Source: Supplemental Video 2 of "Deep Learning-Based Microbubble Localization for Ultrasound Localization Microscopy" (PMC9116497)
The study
The authors train a neural network on simulated ultrasound data to locate gas microbubbles, a blood-borne contrast agent, and apply it to the surface vessels of the chorioallantoic membrane (CAM) of living chicken embryos grown outside the shell.

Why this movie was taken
It is an example of a proposed blood flow display. Definity microbubbles (50 µL) were injected into a CAM surface vessel and imaged with 20-MHz ultrasound at 1000 frames per second (after compounding). Each image was processed by the network, and the latest 30 outputs were summed in a sliding window, so the window is still filling at the start. Single panel; black to red to yellow-white presumably means increasing summed microbubble signal (no colour key given). No tissue or cell label. No clock or scale bar; playback speed is not stated, and many movie frames are repeats.

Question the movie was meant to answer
What does the summed, network-processed microbubble signal show of the vessels and the flow in them over time?

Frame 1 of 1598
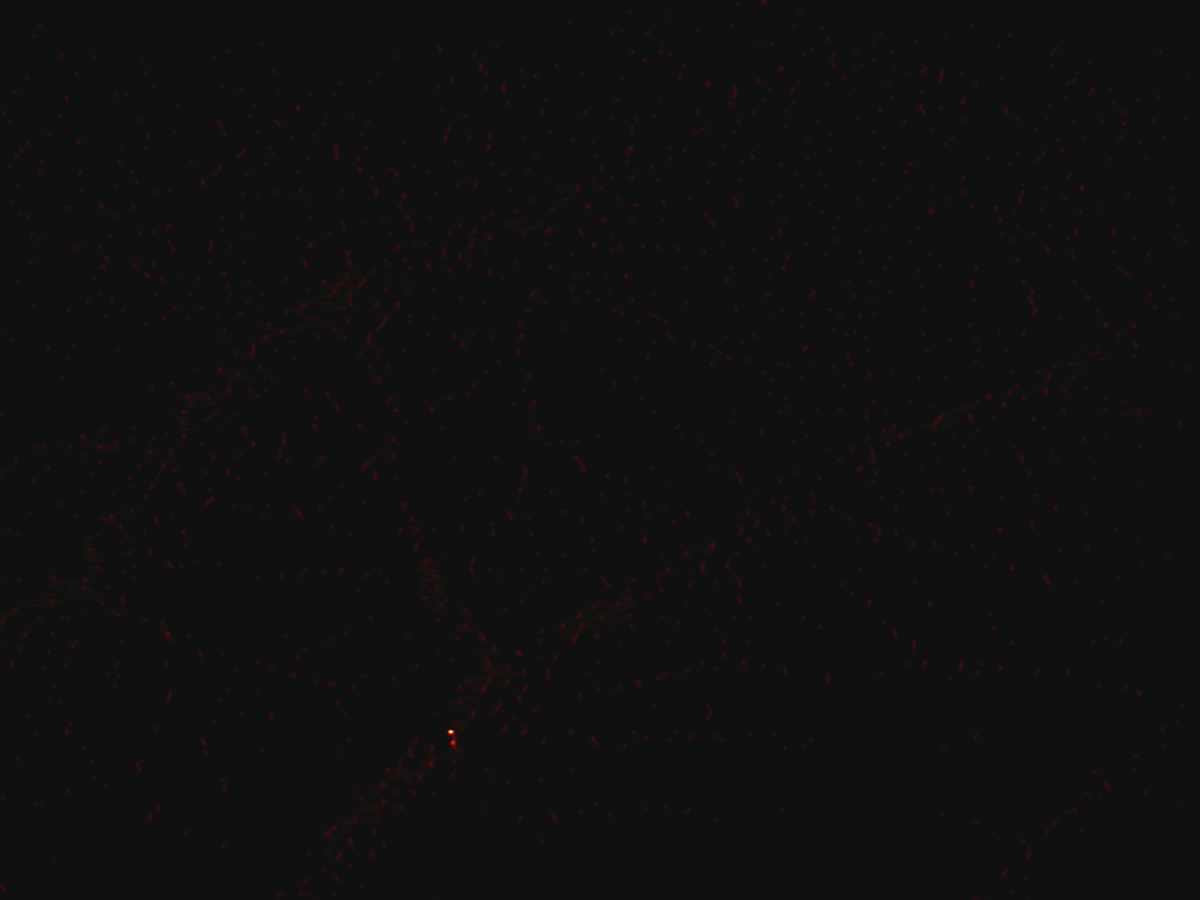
The chorioallantoic membrane is the chick embryo's respiratory organ. In general, the embryo's heart drives oxygen-poor blood through allantoic arteries into a dense capillary plexus beneath the surface epithelium, and veins return it oxygenated. Definity bubbles are gas-filled lipid shells roughly the size of a red cell or smaller, so they stay inside vessels and travel with the blood. The experiment uses them as flow tracers: adding up their positions over 30 ms should draw the perfused lumens, and changes in that sum should show how blood moves through them.

Bubbles have already spread through the network, because detections are scattered across most of the membrane while the summing window has barely begun to fill. They crowd into bands that outline the larger vessels: a trunk that forks into two branches, and a separate curved vessel beside it. This crowding fits wide lumens that hold more blood and so more bubbles. The sparse points between the bands are probably bubbles in small vessels and the capillary plexus, though some may be false detections. One spot in the trunk is far stronger than the rest, perhaps a slow or stuck bubble or a cluster. A single frame cannot give flow direction, or tell artery from vein.

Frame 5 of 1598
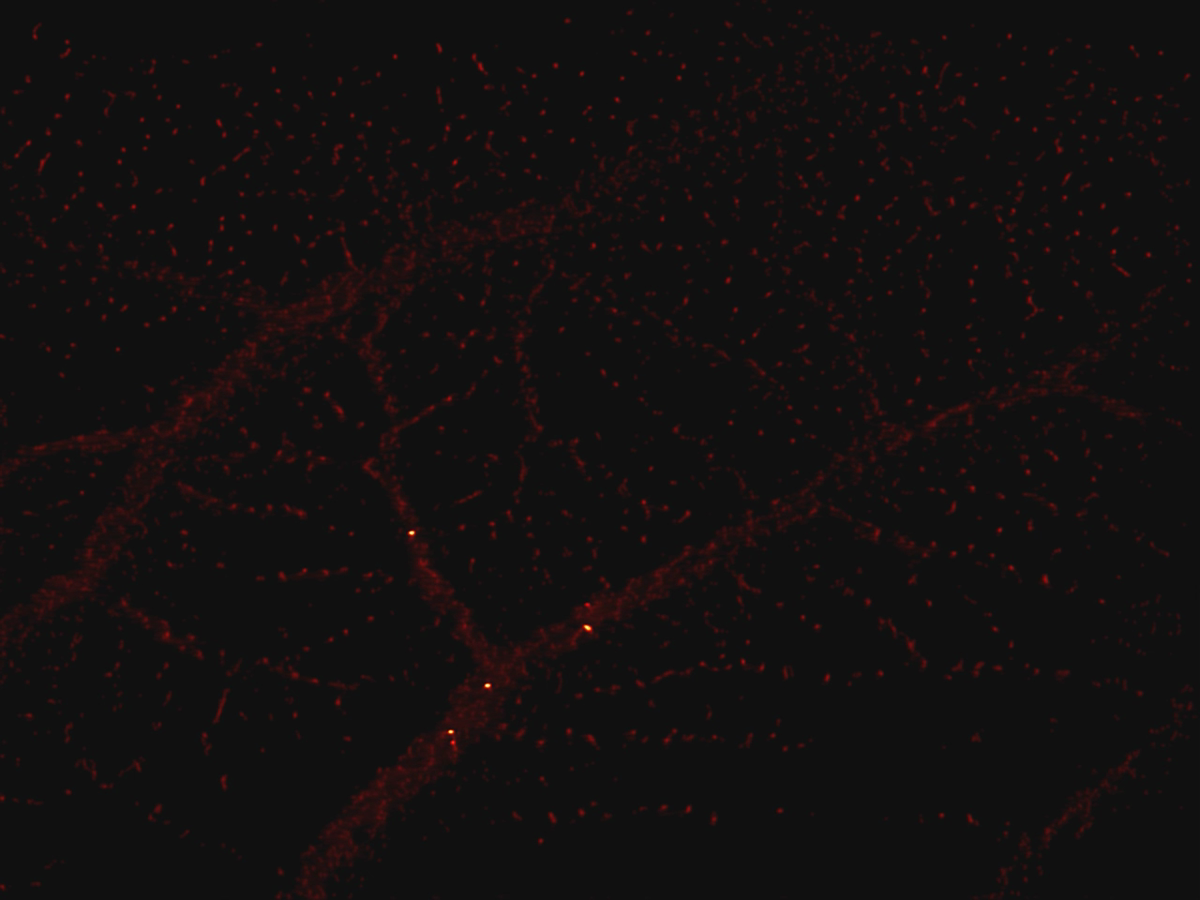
Flowing blood is carrying bubbles through enough positions to fill in the larger lumens: the trunk, its fork and the curved vessel are now continuous bands, and finer side branches have appeared, including a twig on the thinner branch. The stronger signal reflects the filling window, not new vessels or a rise in perfusion.

The contrast between vessel sizes hints at speed. In the wide vessels, detections smear into a diffuse cloud, as expected if bubbles move on between images. Between them, many remain compact dots or short streaks, probably bubbles creeping through small vessels and capillaries, where blood is generally slower, though some could be false detections.

The strong trunk spot has stayed in place, and three more have appeared, at the fork and on each branch. They may be slow or adherent bubbles, or clusters, but the sum holds past detections, so staying put does not yet prove arrest. Flow direction is still unresolved.

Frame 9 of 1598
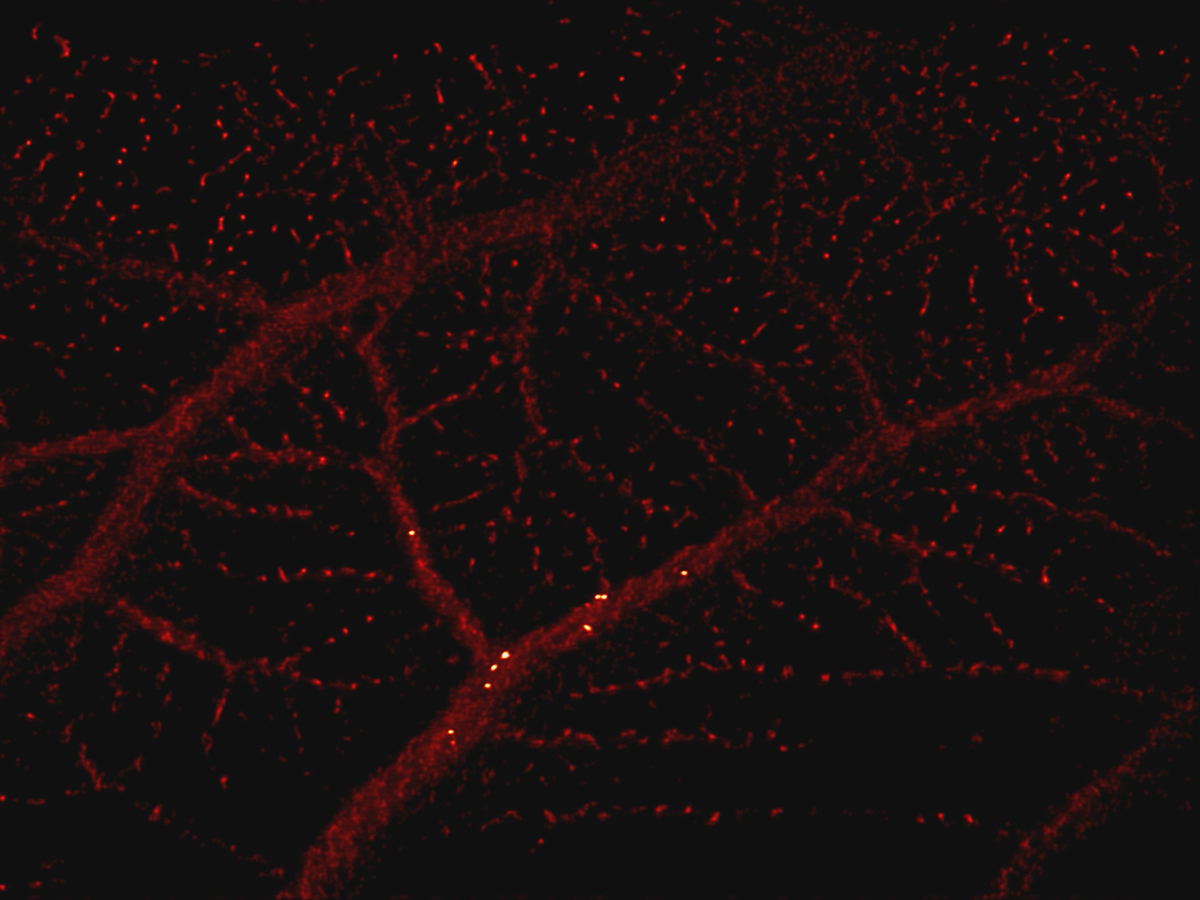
Blood keeps carrying bubbles through the same lumens, and the filling window now resolves finer branching. Side branches join the thicker arm of the fork, and rows of dots lie alongside the trunk, probably tracing small feeding or draining vessels. The thin arm now reaches the curved vessel. CAM arteries and veins typically interleave and exchange blood through capillaries, so this could be a crossing as easily as a true junction.

Between the vessels, many dots have brightened in place or drawn out into short streaks while the wide lumens stay evenly speckled. This supports slow transit in small vessels, although repeated false detections remain possible.

The strong spots have roughly doubled. Older ones persist, and new ones appear abruptly at the fork and along the thicker arm. They form no ordered track, so scattered, brief, strong detections now seem likelier than a growing set of stuck bubbles. Spots that vanish once the window moves past them would support that. Flow direction remains unresolved.

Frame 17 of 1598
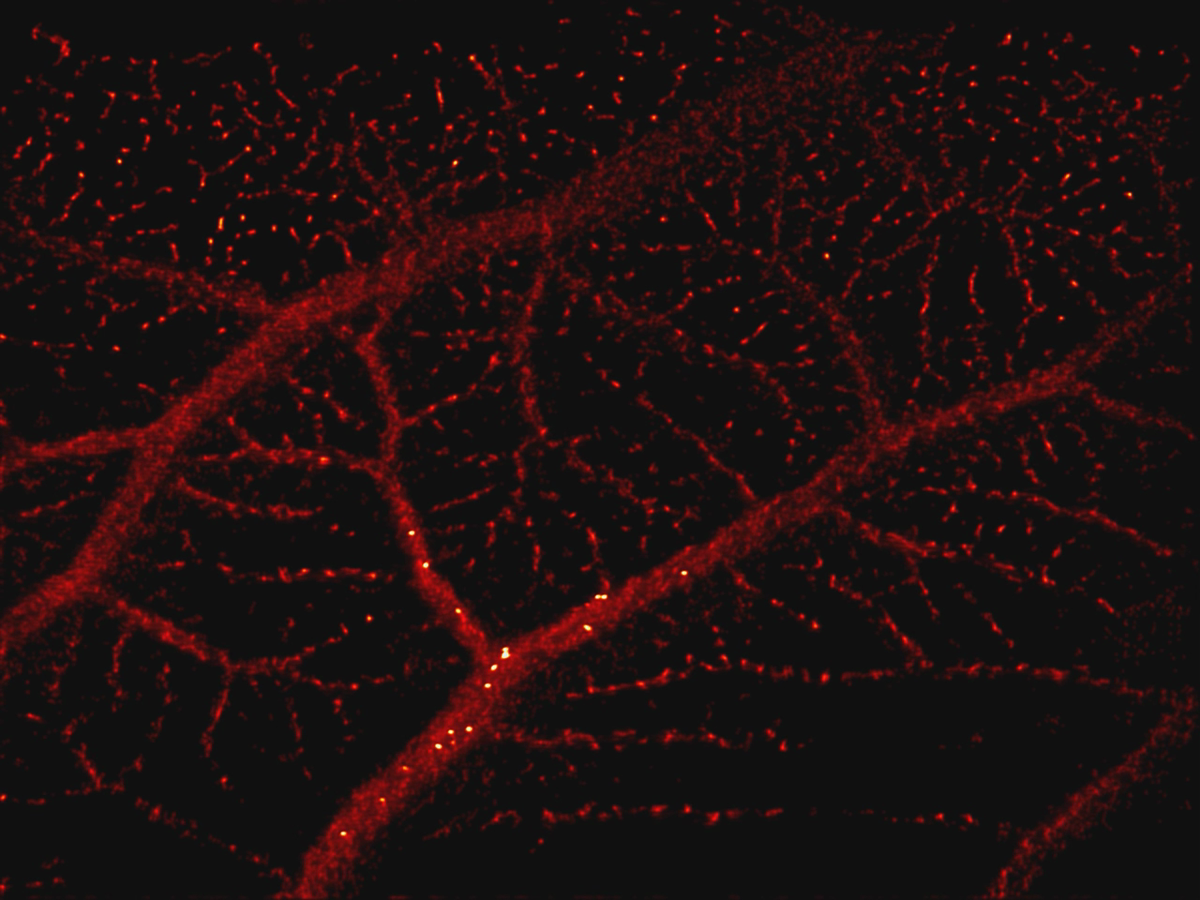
Blood in the forked vessel now appears to drain from the arms into the trunk. New strong spots on the thin arm appear one after another, each nearer the fork, and others appear far along the trunk. They are not one bubble's track: some steps within about 3 movie frames are several times too long for this arm's flow, and distant trunk spots appear together. Separate strong bubbles or clusters, each detected briefly, explain them better. The direction rests more firmly on the unprocessed images of the same recording, where speckle from the bubbles runs down both arms toward the fork. The fork is therefore a confluence and the vessel probably a vein, which in the CAM carries oxygenated blood. No old spots have cleared yet, so the pattern is still cumulative.

Elsewhere, dots between the large vessels lengthen and link into short curved paths, supporting slow transit through small vessels. The overall strengthening still fits the filling window, not increased perfusion.

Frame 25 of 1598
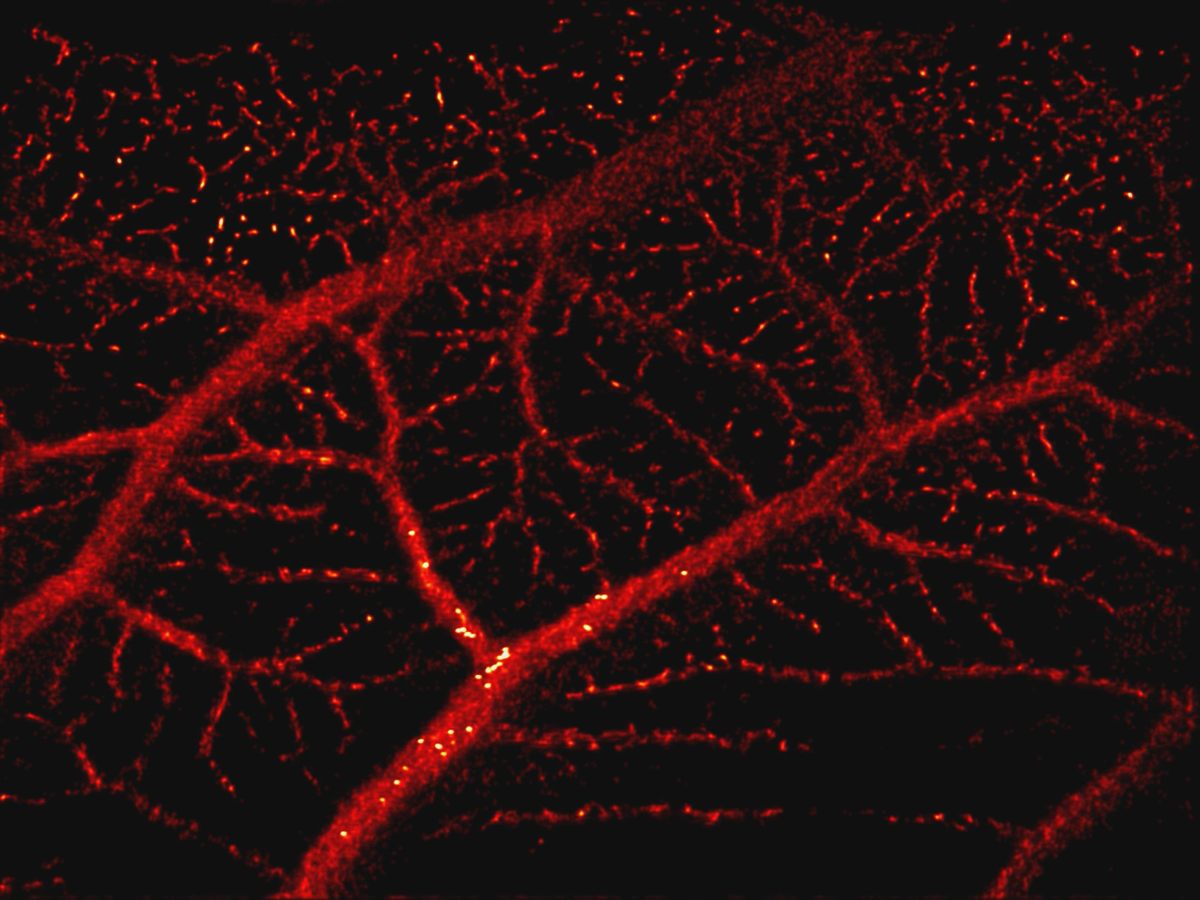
Blood still leaves the thin arm at the fork and enters the trunk. Strong new spots on that arm mostly arrive a little nearer the fork each time, adding support for drainage through a probable vein. Unlike the earlier, widely spaced ones, their short steps match the speed at which this arm's speckle moves in the unprocessed images, so they may mark one bubble or cluster in transit. The closer spacing does not show slowing: flow in this arm is still near its fast level. In the trunk and at the fork, new spots mostly fill gaps without extending the farthest point, as followers on the same route would. The thicker arm gains hardly any clear new spots, so the display alone says less about its inflow.

In the beds between large vessels, dots have joined into short curved, branching paths, probably bubbles threading small vessels and parts of the plexus. A few compact dots strengthen without moving, suggesting very slow or stalled bubbles, or repeated false detections. No strong spot has cleared, and general brightening still fits the filling window.

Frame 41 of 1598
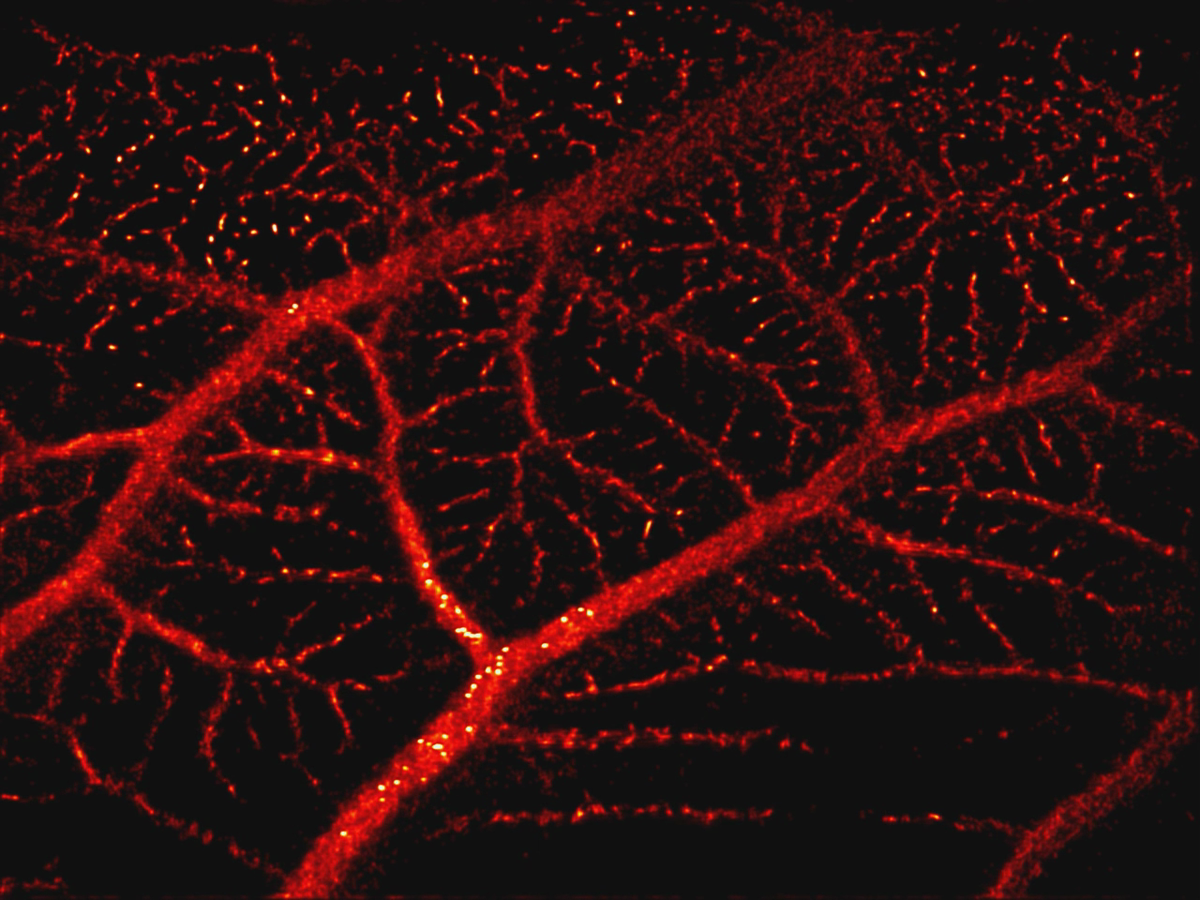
Blood flow is now clearing bubbles from view as well as adding them: the window has begun to drop its oldest images, and the farthest strong spots on both arms have vanished while newer ones lie closer to the fork. This loss argues against bubbles stuck at those sites and adds support for transit. The thicker arm's fresh spots near the junction make inflow from it likelier too, so a confluence still fits, though their order is not clean enough to prove it. In the trunk, spots thicken behind the farthest one, as expected of more bubbles following.

The wide lumens filled evenly for 30 movie frames and then levelled off. The 30-image window therefore filled at one image per frame, which at 1000 images per second makes each frame about 1 ms. The plateau fits sustained perfusion. One strong spot, then a close neighbour, appears on the curved vessel near a side branch, too little to give direction. The thin arm's upper end arcs clearly to that vessel, but overlap remains possible. In the plexus, some dots persist in place, probably slow or stalled bubbles or repeated false detections.

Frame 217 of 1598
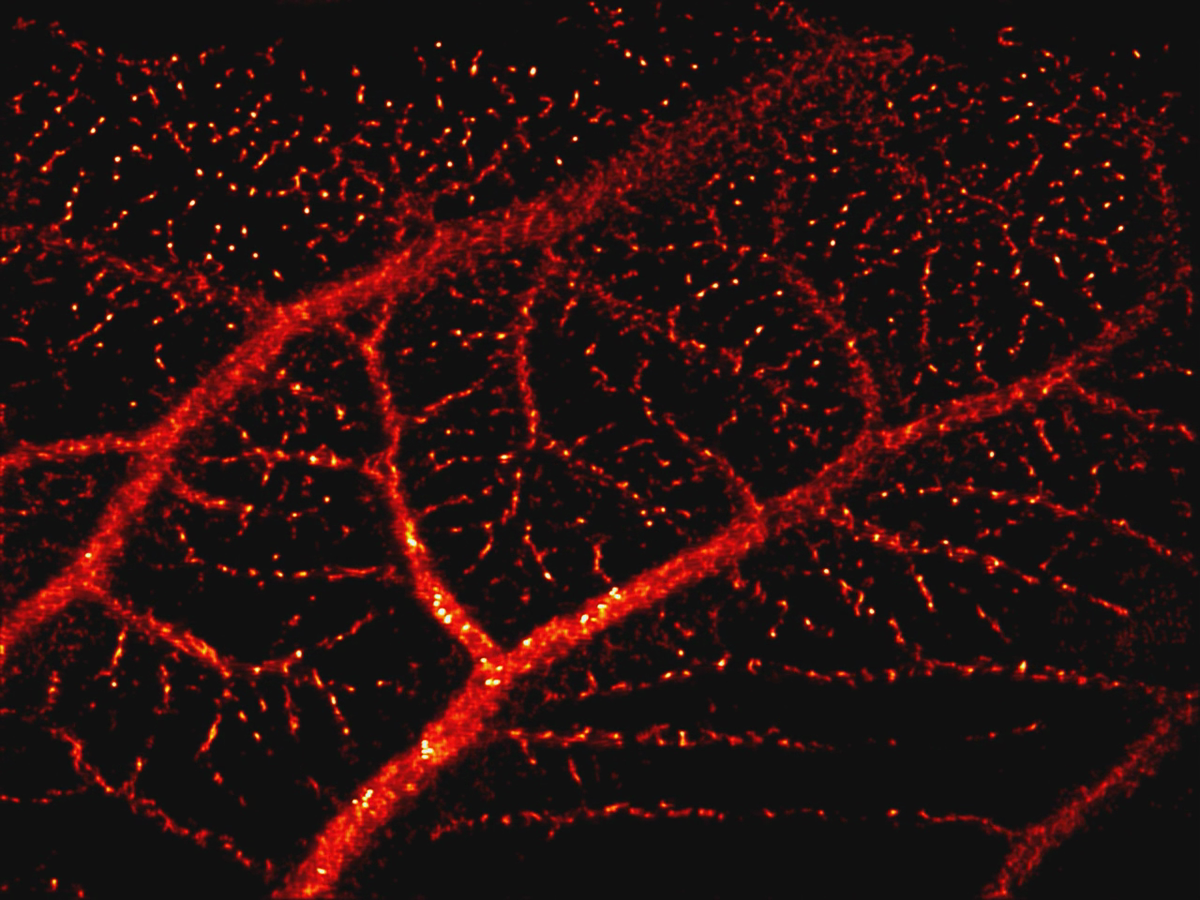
Blood in the small vessels is slowing. Across the beds between the large vessels, the short streaks and linked paths break up gradually into compact, brighter dots, as expected if each bubble covers less distance within the same 30-ms window. Because this happens across most of the plexus, scattered stalled bubbles alone are a poor explanation. Fewer detections cannot explain it all either, since speckle in the unprocessed images also slows, to less than a third of its early speed in one of the long side vessels. The likeliest cause is diastole, when driving pressure falls between heartbeats: at one image per frame the decline takes about 0.2 s, a plausible part of a beat. A return of streaks would support pulsation.

The large lumens stay perfused but look more granular. Strong spots on both arms and in the trunk keep being replaced and now gather in tighter clusters, consistent with continued, slower drainage rather than adhesion. On the curved vessel, isolated strong spots appear successively farther from its broad, diffuse end. This hints at flow away from that end, though they may be different bubbles.

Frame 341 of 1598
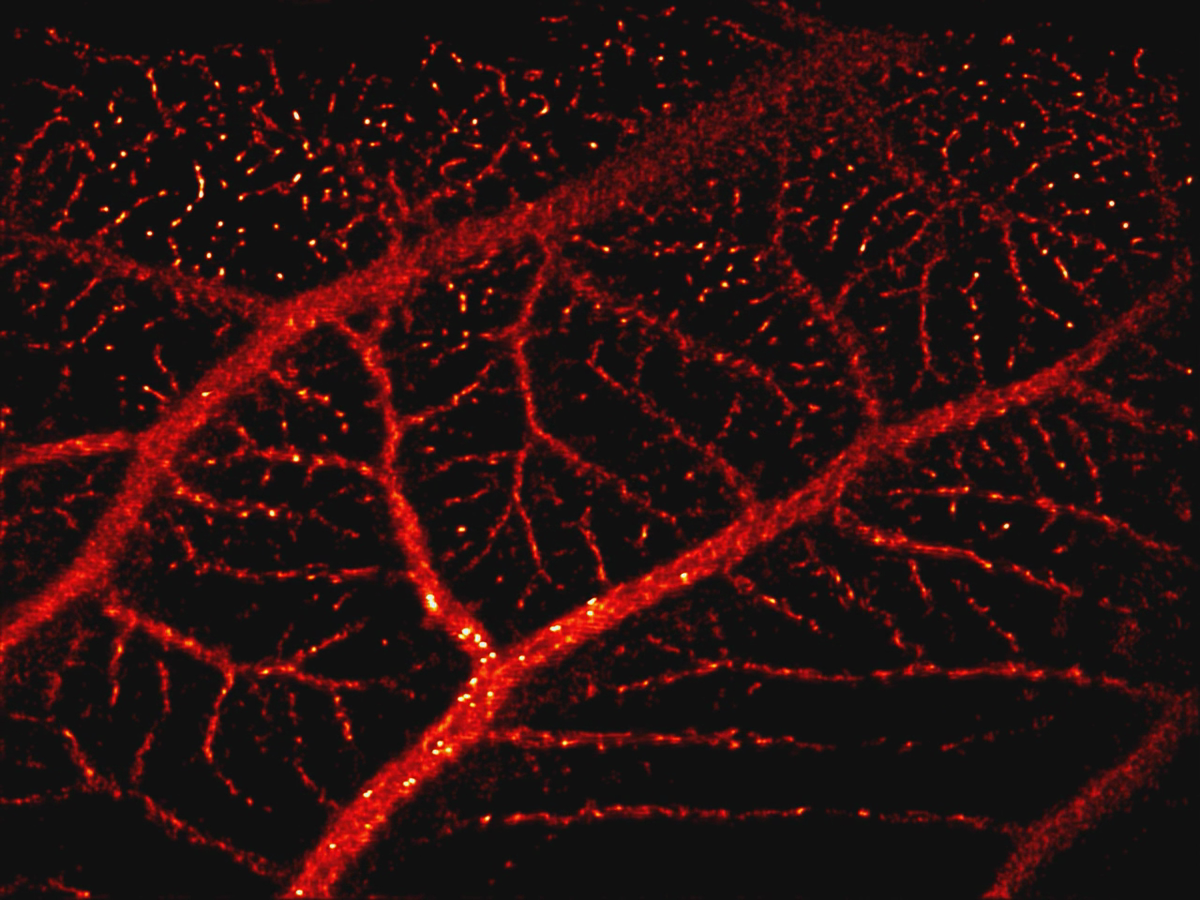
Blood has sped up again in the small vessels, the return of streaks that a heartbeat would predict. Flow first stays slow, with the plexus still dotted. Then the curved vessel turns smoother and more diffuse, its side branches fuse into continuous lines, and only later do many plexus dots stretch back into short paths, patchily, with compact dots remaining. A systolic pressure pulse passing from an artery through its branches into the capillaries would give this order, so the curved vessel is probably the artery. Its fading fits faster bubbles that linger less at each point or are detected less well, rather than lost perfusion.

In the forked vessel, strong spots bunch on the thin arm just above the fork, then spread through the junction into the trunk, adding support for venous drainage that quickens after the arterial side. One slow-fast swing does not prove a rhythm; a repeat would. If these identities hold, the thin arm's upper end more likely overlaps the curved vessel than joins it.

